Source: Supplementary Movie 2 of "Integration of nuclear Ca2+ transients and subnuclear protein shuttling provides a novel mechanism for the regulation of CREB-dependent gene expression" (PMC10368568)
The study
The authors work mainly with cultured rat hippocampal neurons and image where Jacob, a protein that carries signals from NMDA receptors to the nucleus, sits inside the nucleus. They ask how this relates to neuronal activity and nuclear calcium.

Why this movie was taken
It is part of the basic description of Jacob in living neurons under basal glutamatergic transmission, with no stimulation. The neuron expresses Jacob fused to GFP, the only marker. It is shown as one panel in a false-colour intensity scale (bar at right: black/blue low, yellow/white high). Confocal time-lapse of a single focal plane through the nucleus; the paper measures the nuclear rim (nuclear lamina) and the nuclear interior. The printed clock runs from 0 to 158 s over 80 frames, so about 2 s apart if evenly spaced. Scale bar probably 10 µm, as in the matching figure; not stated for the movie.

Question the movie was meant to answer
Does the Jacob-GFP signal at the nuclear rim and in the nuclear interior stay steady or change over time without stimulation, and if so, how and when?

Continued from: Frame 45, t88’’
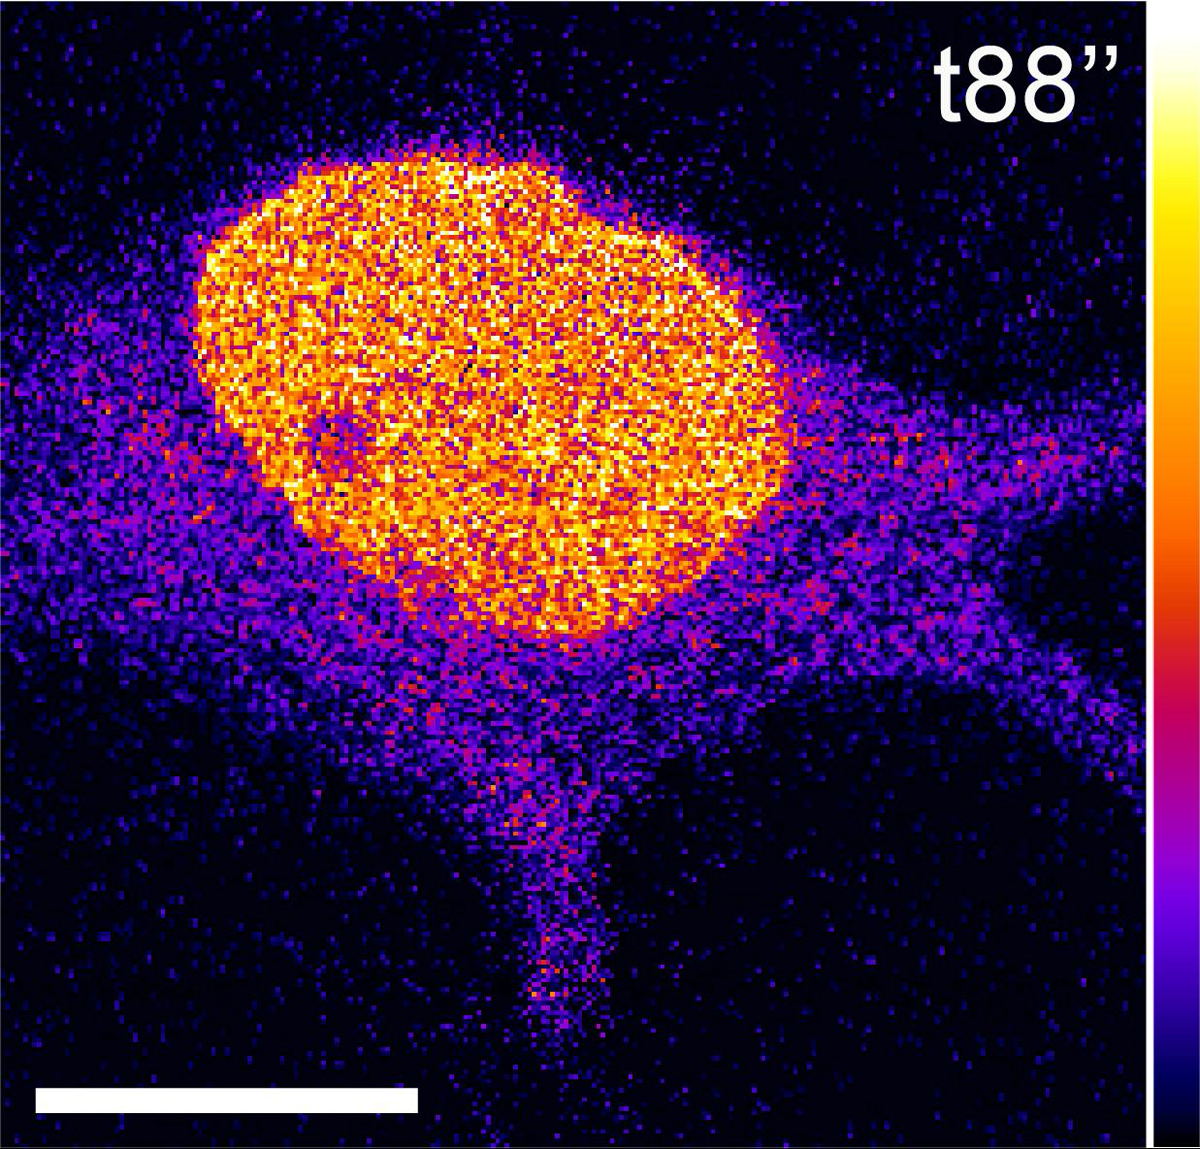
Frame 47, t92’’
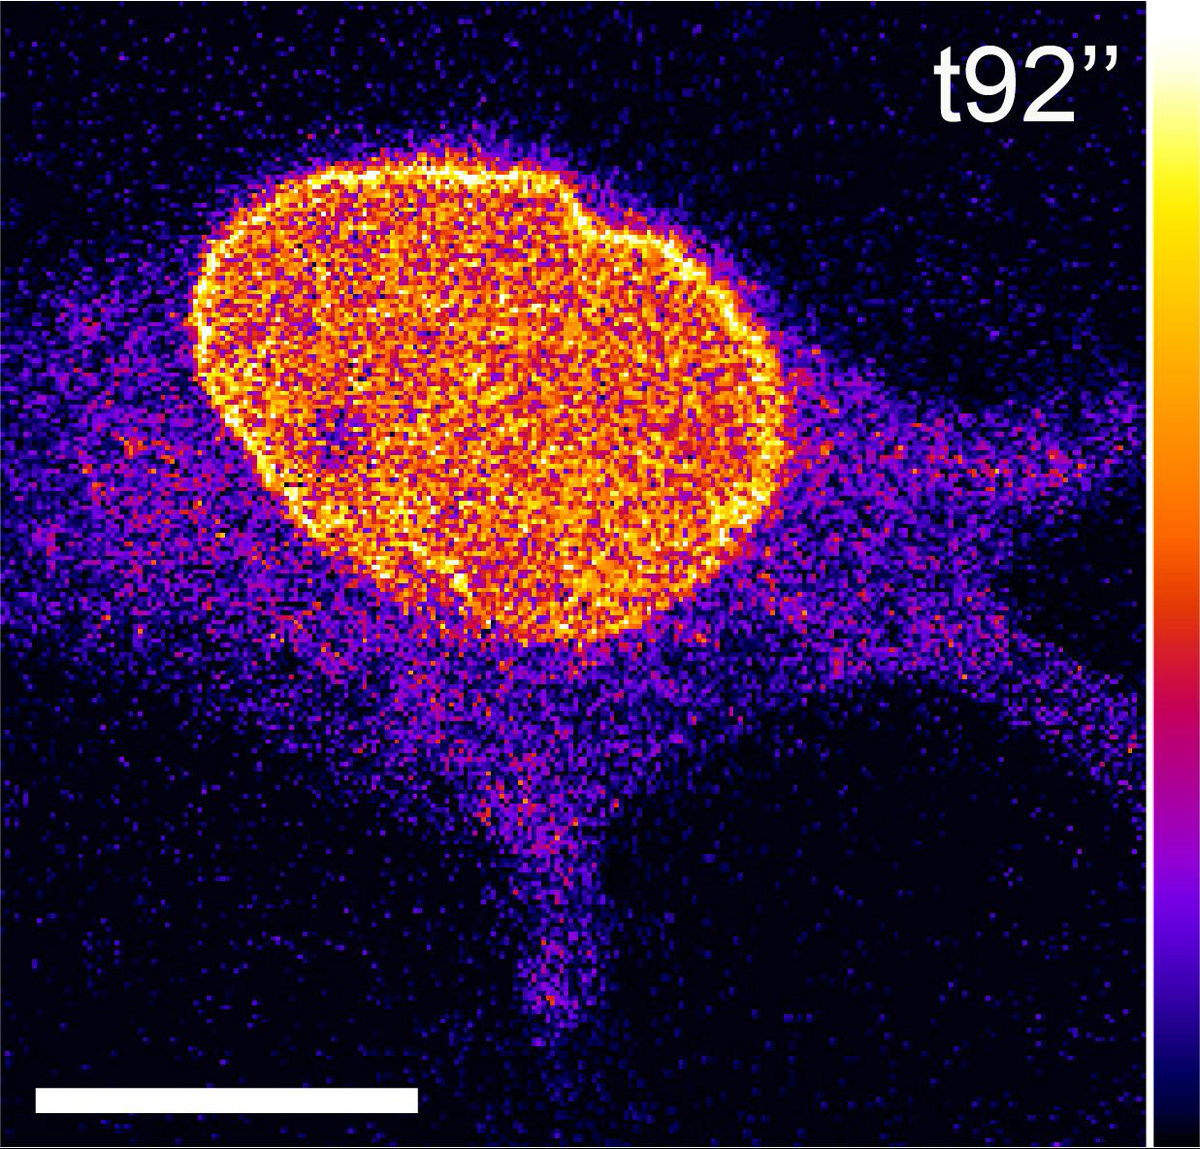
Jacob rebinds the lamina after the sixth release, slowly over the first 2 s and faster over the next 2 s. At 90 s a thin rim already lines the upper indentation and the side of the nucleus near the presumed nucleolus, but it is patchy on the opposite side and still missing at the lower fold. The nucleoplasm remains nearly as full as at 88 s and outlines the nucleolus sharply. By 92 s the rim is bright and nearly continuous, the fold is redrawn, and the nucleoplasm has dimmed so that the nucleolus loses contrast.

The uneven return at 90 s may reflect local differences in binding or in how steeply the envelope crosses the focal plane. Two seconds after loss was seen, Jacob has regained less of the rim than in the fifth cycle but more than in the fourth. The trigger therefore probably lasted an intermediate time, or the 88 s frame caught the release nearer its start; a calcium rise of intermediate length would fit but is not measured. The somatic and dendritic pools stay roughly level, so the rim is probably refilled from the nucleoplasm.

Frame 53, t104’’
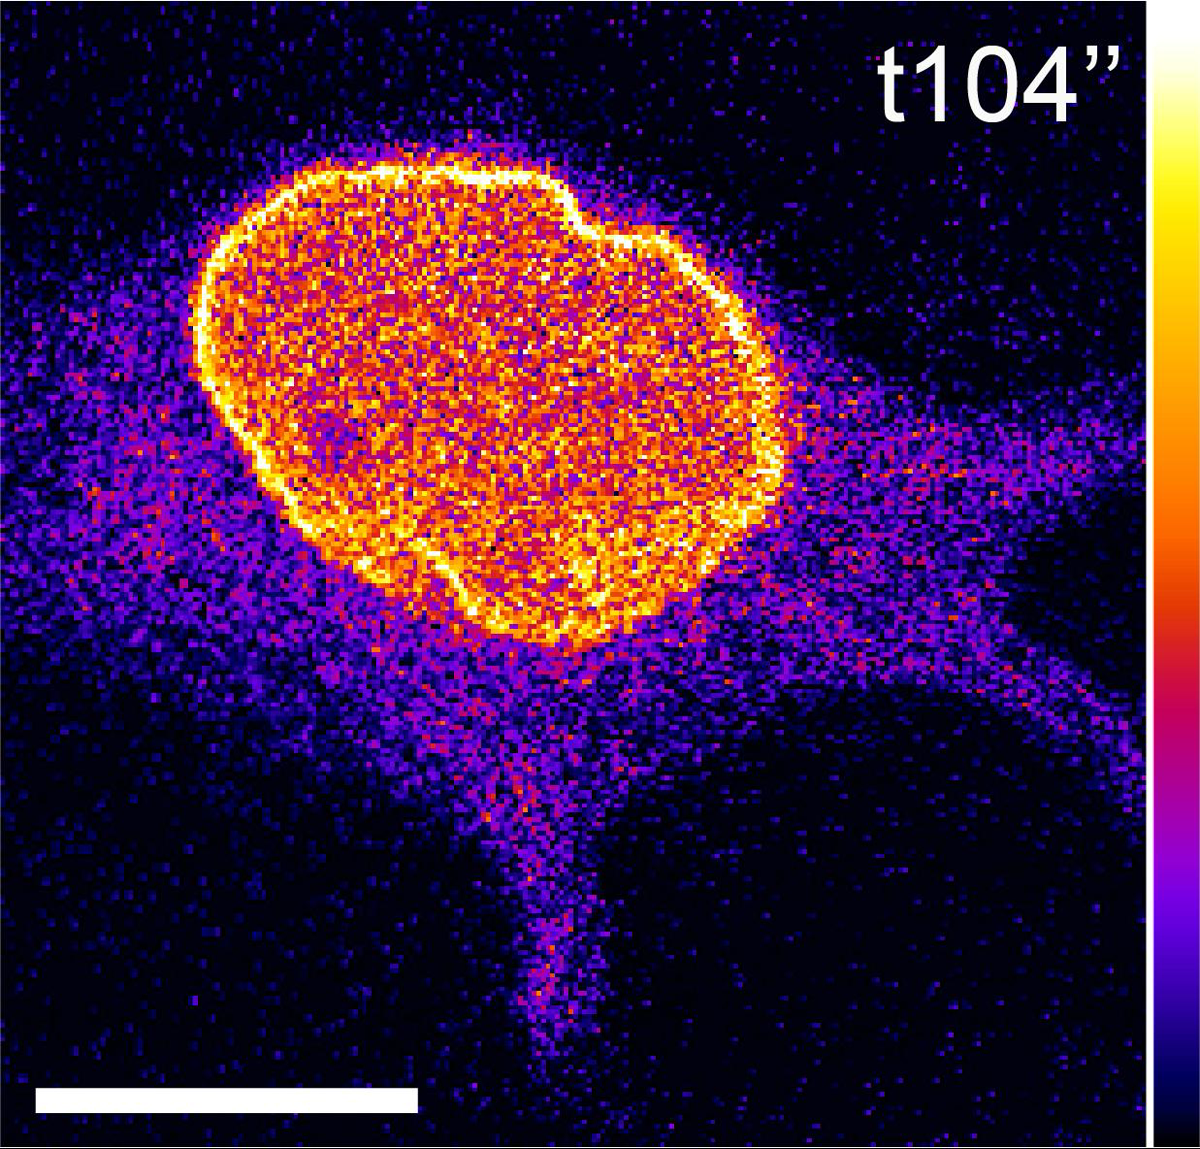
Jacob probably goes through a small, partial release before settling firmly back on the lamina. The sixth recovery is nearly done at 94 s, with a strong rim and a dim nucleoplasm. At 96 s the rim thins and turns patchy, the fold weakens and the interior brightens across the whole nucleus by about 7%, against 20 to 30% in the full releases. By 98 s the rim is stronger again while the nucleoplasm is still fairly full, and from 100 to 104 s the nucleoplasm dims and the rim and fold become sharply drawn.

The opposite changes in the two pools, and their graded return, argue against simple flicker. A weaker trigger could have freed only part of the bound Jacob, or a fuller release could have peaked between frames, already rebinding by 96 s; a slight focus shift could also contribute. If real, it means lamina binding need not be all-or-none, and a small calcium rise would fit, though unmeasured here. The somatic pool stays roughly level, and the presumed nucleolus remains visible at 104 s.

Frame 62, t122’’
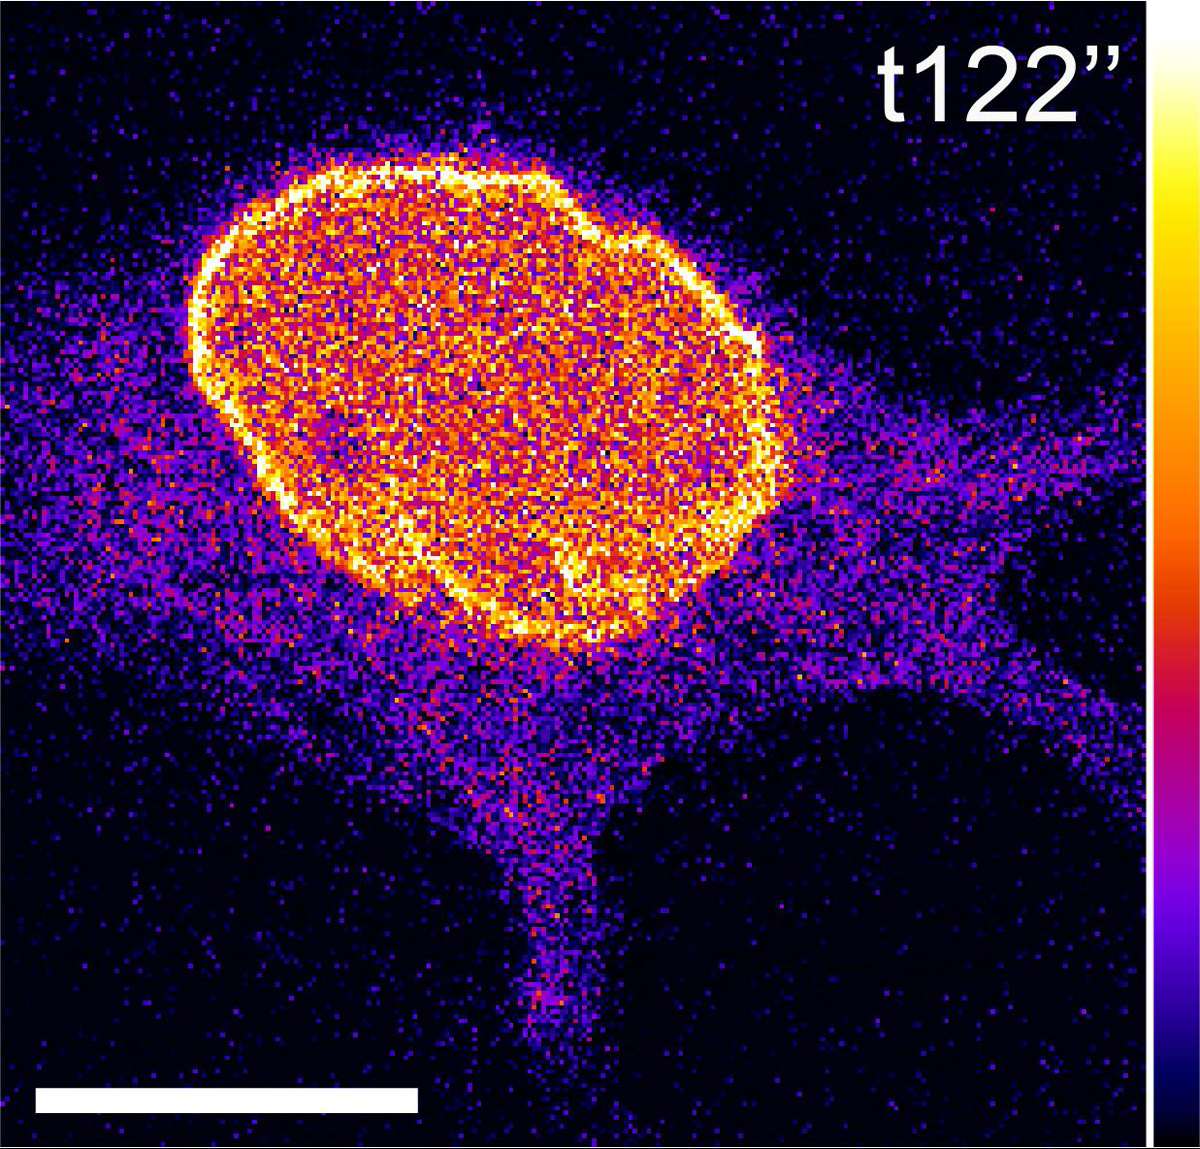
Jacob stays mostly bound to the lamina, with no full release seen between 104 and 122 s, but it slips partly free twice, at 108 and 112 s. Each time the interior brightens by 5 to 6% across the whole nucleus while the rim weakens, slightly at 108 s and more clearly at 112 s, and each time the change reverses within 2 s. The dips match the one at 96 s in size and far exceed the frame-to-frame variation of the quiet bound phases. Weak triggers 4 s apart would fit, or fuller releases caught during rebinding; firing and calcium are not recorded.

About 34 s have now passed since the sixth release, longer than any earlier gap between full releases, which further weakens a fixed nuclear clock. From 114 to 122 s the rim is steady and nearly continuous, so the neuron's trigger seems to have gone quiet. Substantial Jacob remains in the nucleoplasm even in this bound phase, so rest is probably a balance between bound and free pools rather than complete capture.

The lower fold sharpens and blurs independently of these dips, consistent with small focus or envelope shifts. The somatic pool stays level.

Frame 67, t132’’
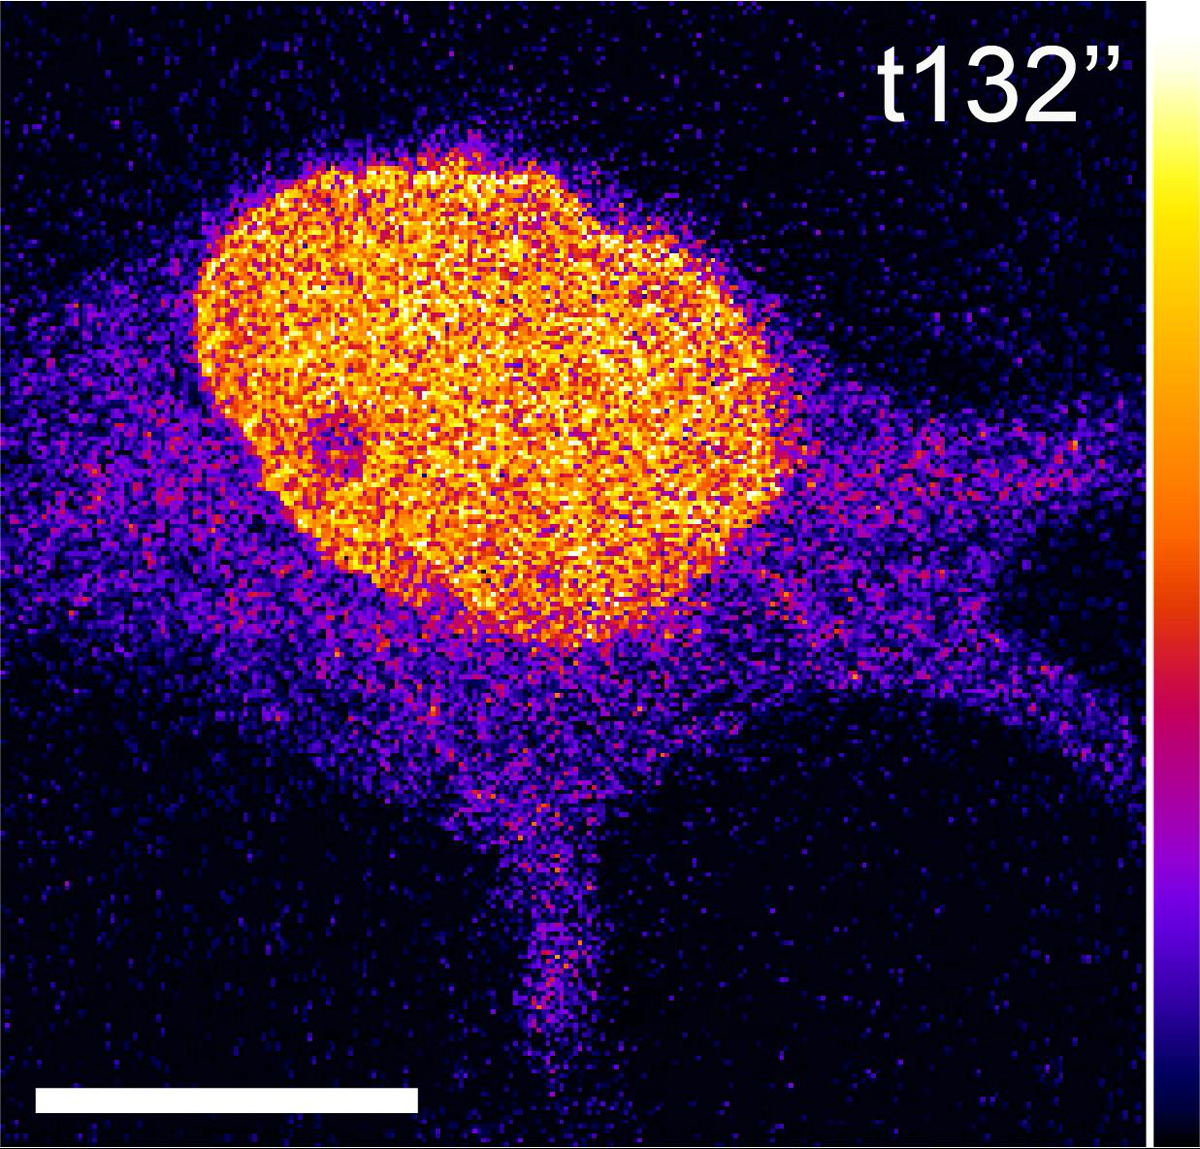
Jacob lets go of the lamina a seventh time, between 130 and 132 s, about 44 s after the sixth full release and 20 s after the last partial dip. The long stretch without a full release was therefore a pause, not a loss of the ability to release. Up to 130 s the rim stays bright and the nucleoplasm comparatively dim, with no gradual leak. By 132 s enrichment is lost around essentially the whole envelope, and Jacob fills the nucleoplasm around the sharply outlined presumed nucleolus. A long bound phase evidently does not lock Jacob in place, so its binding remains quickly reversible. A spontaneous burst raising nuclear calcium is still the probable trigger, though unmeasured here.

At the lower fold, the strip outside the inner line is now dimmer than the main nucleoplasm, as expected if the slanted envelope leaves little nucleoplasm in the optical section there. The somatic pool and nuclear outline change little, again favouring redistribution within the nucleus.

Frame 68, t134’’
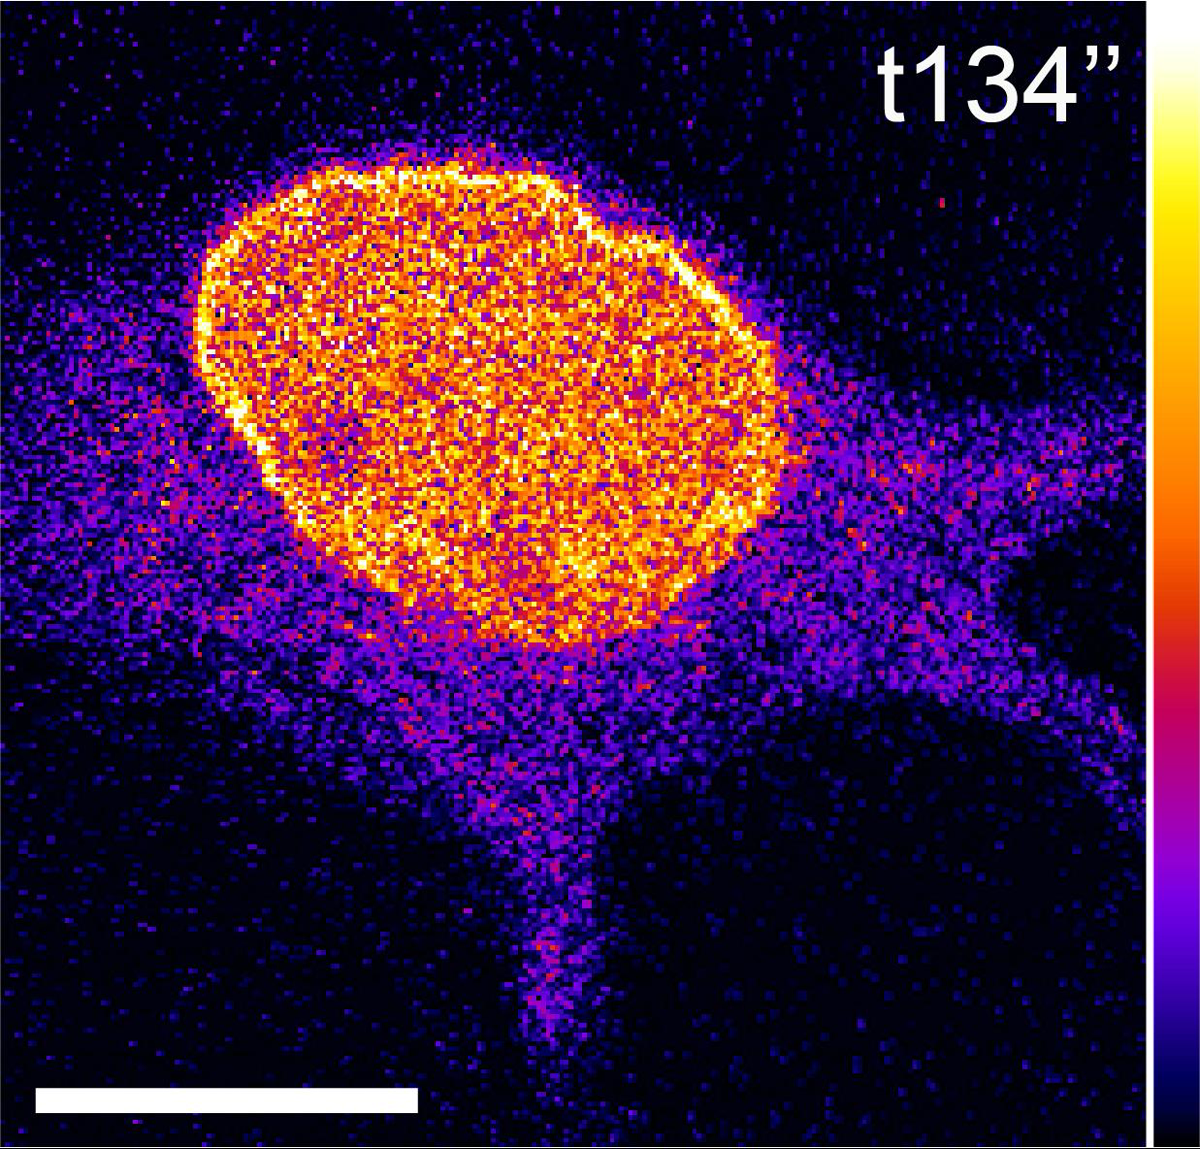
Jacob is already rebinding the lamina 2 s after the seventh release, so the long bound phase before this cycle has not slowed its return. By 134 s a thin, bright rim again lines the upper indentation and both flanks of the nucleus. The nucleoplasm dims in parallel and the presumed nucleolus loses contrast, as expected if freed Jacob refills the rim from inside. The soma and dendrites stay roughly level, giving no sign of import.

Recovery is incomplete: the nucleoplasm is still fairly full, and the lower nucleus shows diffuse bright patches instead of a sharp rim and fold. Because that region has repeatedly blurred on its own, a slanted envelope or slight focus shift explains it at least as well as slower local rebinding. The quick start closely matches the second, third and fifth cycles, and is quicker than the sixth, which again suggests a brief trigger, probably a short nuclear calcium rise, which is not measured here.

